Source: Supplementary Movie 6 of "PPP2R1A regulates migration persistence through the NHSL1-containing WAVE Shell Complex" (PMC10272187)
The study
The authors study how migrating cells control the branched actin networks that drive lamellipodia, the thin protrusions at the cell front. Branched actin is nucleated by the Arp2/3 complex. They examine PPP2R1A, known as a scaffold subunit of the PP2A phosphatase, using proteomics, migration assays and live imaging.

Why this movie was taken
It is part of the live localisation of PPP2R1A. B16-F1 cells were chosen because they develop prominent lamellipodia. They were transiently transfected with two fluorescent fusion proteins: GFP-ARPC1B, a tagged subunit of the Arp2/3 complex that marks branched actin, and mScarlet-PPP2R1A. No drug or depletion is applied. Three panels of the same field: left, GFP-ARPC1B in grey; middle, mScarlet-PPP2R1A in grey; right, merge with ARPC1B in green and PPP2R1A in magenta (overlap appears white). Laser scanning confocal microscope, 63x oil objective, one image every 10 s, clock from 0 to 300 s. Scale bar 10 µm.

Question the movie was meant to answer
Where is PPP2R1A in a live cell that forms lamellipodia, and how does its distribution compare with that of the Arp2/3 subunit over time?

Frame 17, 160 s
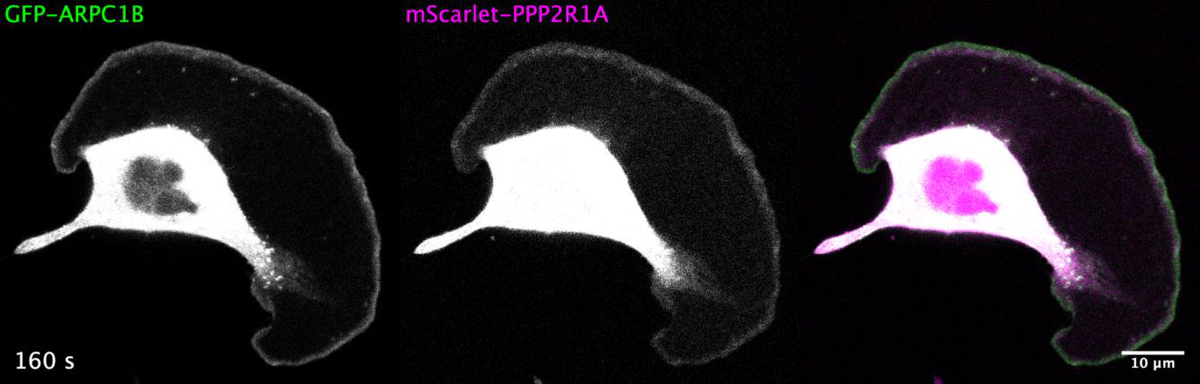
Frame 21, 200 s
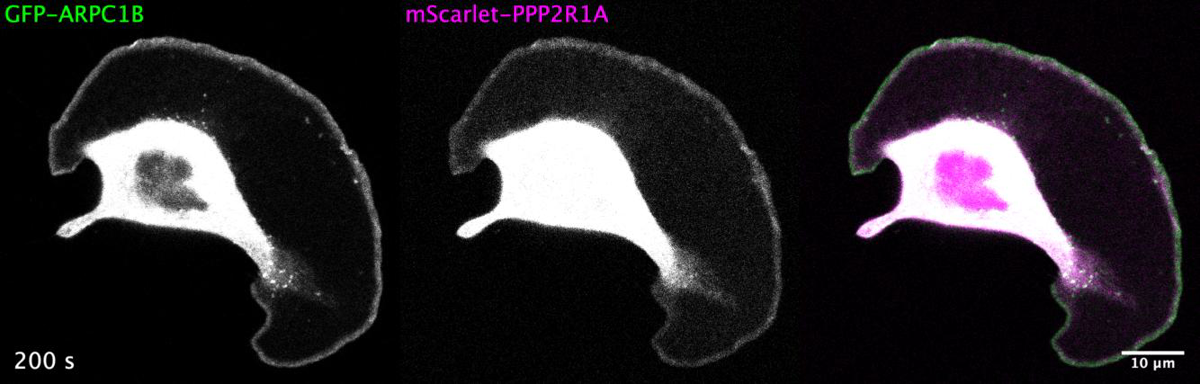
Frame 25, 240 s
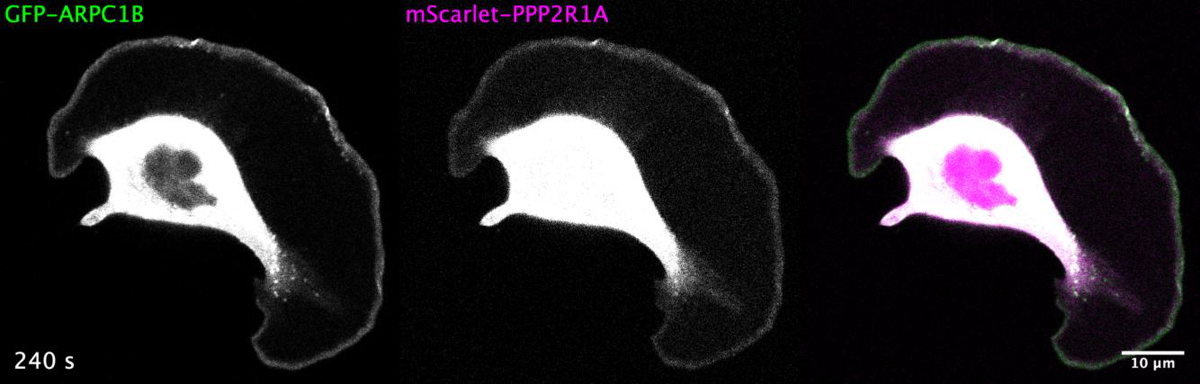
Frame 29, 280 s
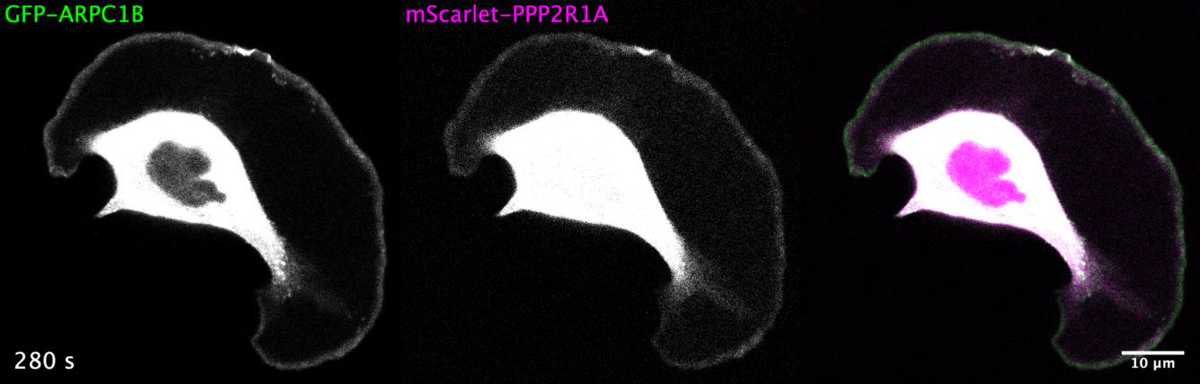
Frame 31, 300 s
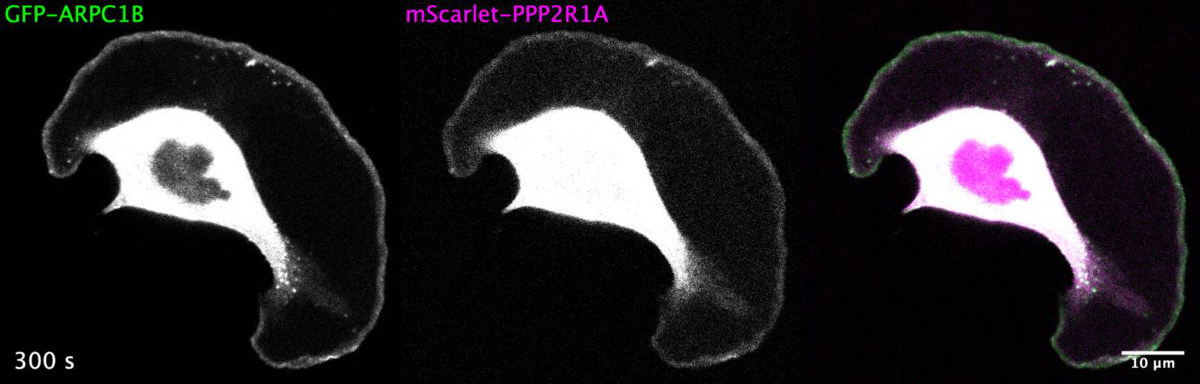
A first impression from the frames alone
Two counter-propagating ARPC1B-rich folds converge and disappear together instead of passing through each other. One fold travels along the upper arc toward the shoulder while another climbs from the right flank. They nearly meet at 280 s, shrink to one spot by 290 s, and by 300 s a remnant lies behind a continuous rim. No fold is seen emerging on the far side within the movie. Mutual annihilation is what excitable waves with a refractory zone do, whereas simple mechanical ripples might be expected to pass through or merge. This is inference from a single collision, followed for only about 10-20 s afterwards.

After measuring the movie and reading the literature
Two edge folds meet and leave one spot
In one migrating cell, two bright folds run towards each other along the front edge and merge into a single fading spot instead of visibly passing through each other, but this is one event, watched for only about 13 seconds afterwards, and most other folds faded without meeting anything.

The claim kept is small: in 1 of 1 head-on meeting, in one B16-F1 cell, two edge folds merged into one fading spot and neither was seen beyond it in the single frame that could show it. Whether meeting caused this is untested, and the count of fold endings speaks against a special role: 6 of 8 folds followed by eye, here and in Movie 5, faded without a head-on partner.

What is seen is clear. One fold runs along the upper arc at about 0.23 um/s and another climbs from the right flank at about 0.31 um/s. On a rim kymograph they draw a V whose fitted arms cross at 287 s. Crests 3.9 um apart at 280 s are one at 290 s. At 300 s a spot lies 2.2 um behind the rim, still 2.5 times as bright as the rim, so it is fading rather than gone. At the predicted exits, the rim has ordinary brightness and the edge is advancing.

The outline suggests a simple account. Each fold is a step with the edge further out ahead than behind, so the pair bound a shrinking plateau. Most loci (109 of 140) retract once; 25 never do and 6 do so twice. When the plateau is used up there is nothing left to fold. A refractory Rac/WAVE state would look the same. Dorsal ruffles are the warning: they annihilate in 79% of collisions, yet their excitable reading was later challenged.

Other measurements also weigh against certainty. Follow-up is about 13 s. Both tracks dim in individual frames before meeting, one track required a choice between two peaks at 230-240 s, and fold pixels are clipped. A hand estimate gives about one in ten for coincident fading, before allowing for selection. One solitary fold lost its brightness while its step persisted, so brightness is an imperfect marker of a front.

"ARPC1B-rich" is not specific: PPP2R1A brightens similarly, with rim correlation 0.92, as thicker folded lamellipodium would.

No comparable meeting appears in 3 other movies opened, two of them too short. The source paper uses the movie for colocalisation; Fig. 4c has only a radial kymograph. Lateral edge waves and annihilation of related actin waves are known. What remains is a single neat example. The decisive experiment is edge kymographs of many collisions, followed for longer than a fold's natural lifetime and compared with solitary folds.

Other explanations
1) Excitable Rac/WAVE wave with a refractory zone (first reader): about 10-15%, included in the 50% above. For: V track, no visible crossing, mostly one pulse per locus. Against: no reporter; ARPC1B and PPP2R1A rise together as folded thickness would. Annihilation does not single out excitability: a 2023 review reports that dorsal ruffles, which annihilate often, were called excitable and that this was challenged because they reflect at the cell boundary.
2) Independent fading at the same place and time: about 30%. For: 6 of 8 followed folds ended without a head-on partner, after about 20-90 s; a rough lifetime near 38 s, estimated by hand from five of them, gives about 0.1 for coincidence, before allowing for the event having been picked out. Against: these two lived about 80 s and 60 s and ended within about 20 s at one point. One of the solitary endings (left corner) lost brightness while its edge step persisted, so fading of brightness is not always the end of a front; this weakens both readings.
3) Crossing, or merger with a dim or delayed exit: about 15-20%. For: about 13 s of follow-up, dips in both tracks, spot still 2.5 x. Against: rim and edge motion at 300 s.
4) Display, focus or bleaching artefact: under 3%; seen in both channels and in the outline.

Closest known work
Nearest opened: PMC4289068 (passages): circular dorsal ruffles on fibroblasts; head-on collisions annihilate in 79% and leave one survivor in 21%, seen as ">" in kymographs, 0.10 um/s in one example. Same: actin-rich folds, head-on meeting, V-shaped end. Differs: dorsal ruffles between nucleus and edge, many events. Left as new: at most one example of the same pattern in folds of a B16-F1 leading edge.
PMC3914813 (opened, passages): excitable model of transient lamellipodia; summarises lateral waves around spreading cells and laterally travelling bulges, with edge dynamics already called excitable. No collision passage found.
PMC10332813 (opened, passages): review; lateral travel of protrusion and retraction in many cells; annihilation in Dictyostelium waves, frog extract and dorsal ruffles; excitable reading of ruffles challenged.
PMC5481797 (title and abstract opening only): ruffles as fronts in a bistable system.
PMC3542403: not in the open collection. The original lateral-wave papers were not opened, so an earlier report of edge-fold collisions may exist there.

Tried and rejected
A second head-on collision: none found. The -26 to 0 degree fold (90-120 s) and the 30-34 degree fold (110-140 s) do not meet; the lower-right pair at 10-30 s do not converge. The left-corner fold at 0-30 s loses brightness without a partner while its edge step persists. Movie 5's kymograph lost the bottom edge after about 400 s and has an empty stretch earlier, so it was judged from frames. The main kymograph has a segmentation fault near +5 to +10 degrees before 150 s, outside the collision arc but close to where the 90-120 s fold ends, so that fold's end is less certain. Movie 5's V in edge velocity near 320-420 s is two new lamellipodial lobes joining beneath a ruffle, not two folds. An excess of ARPC1B over PPP2R1A in the folds was not found.

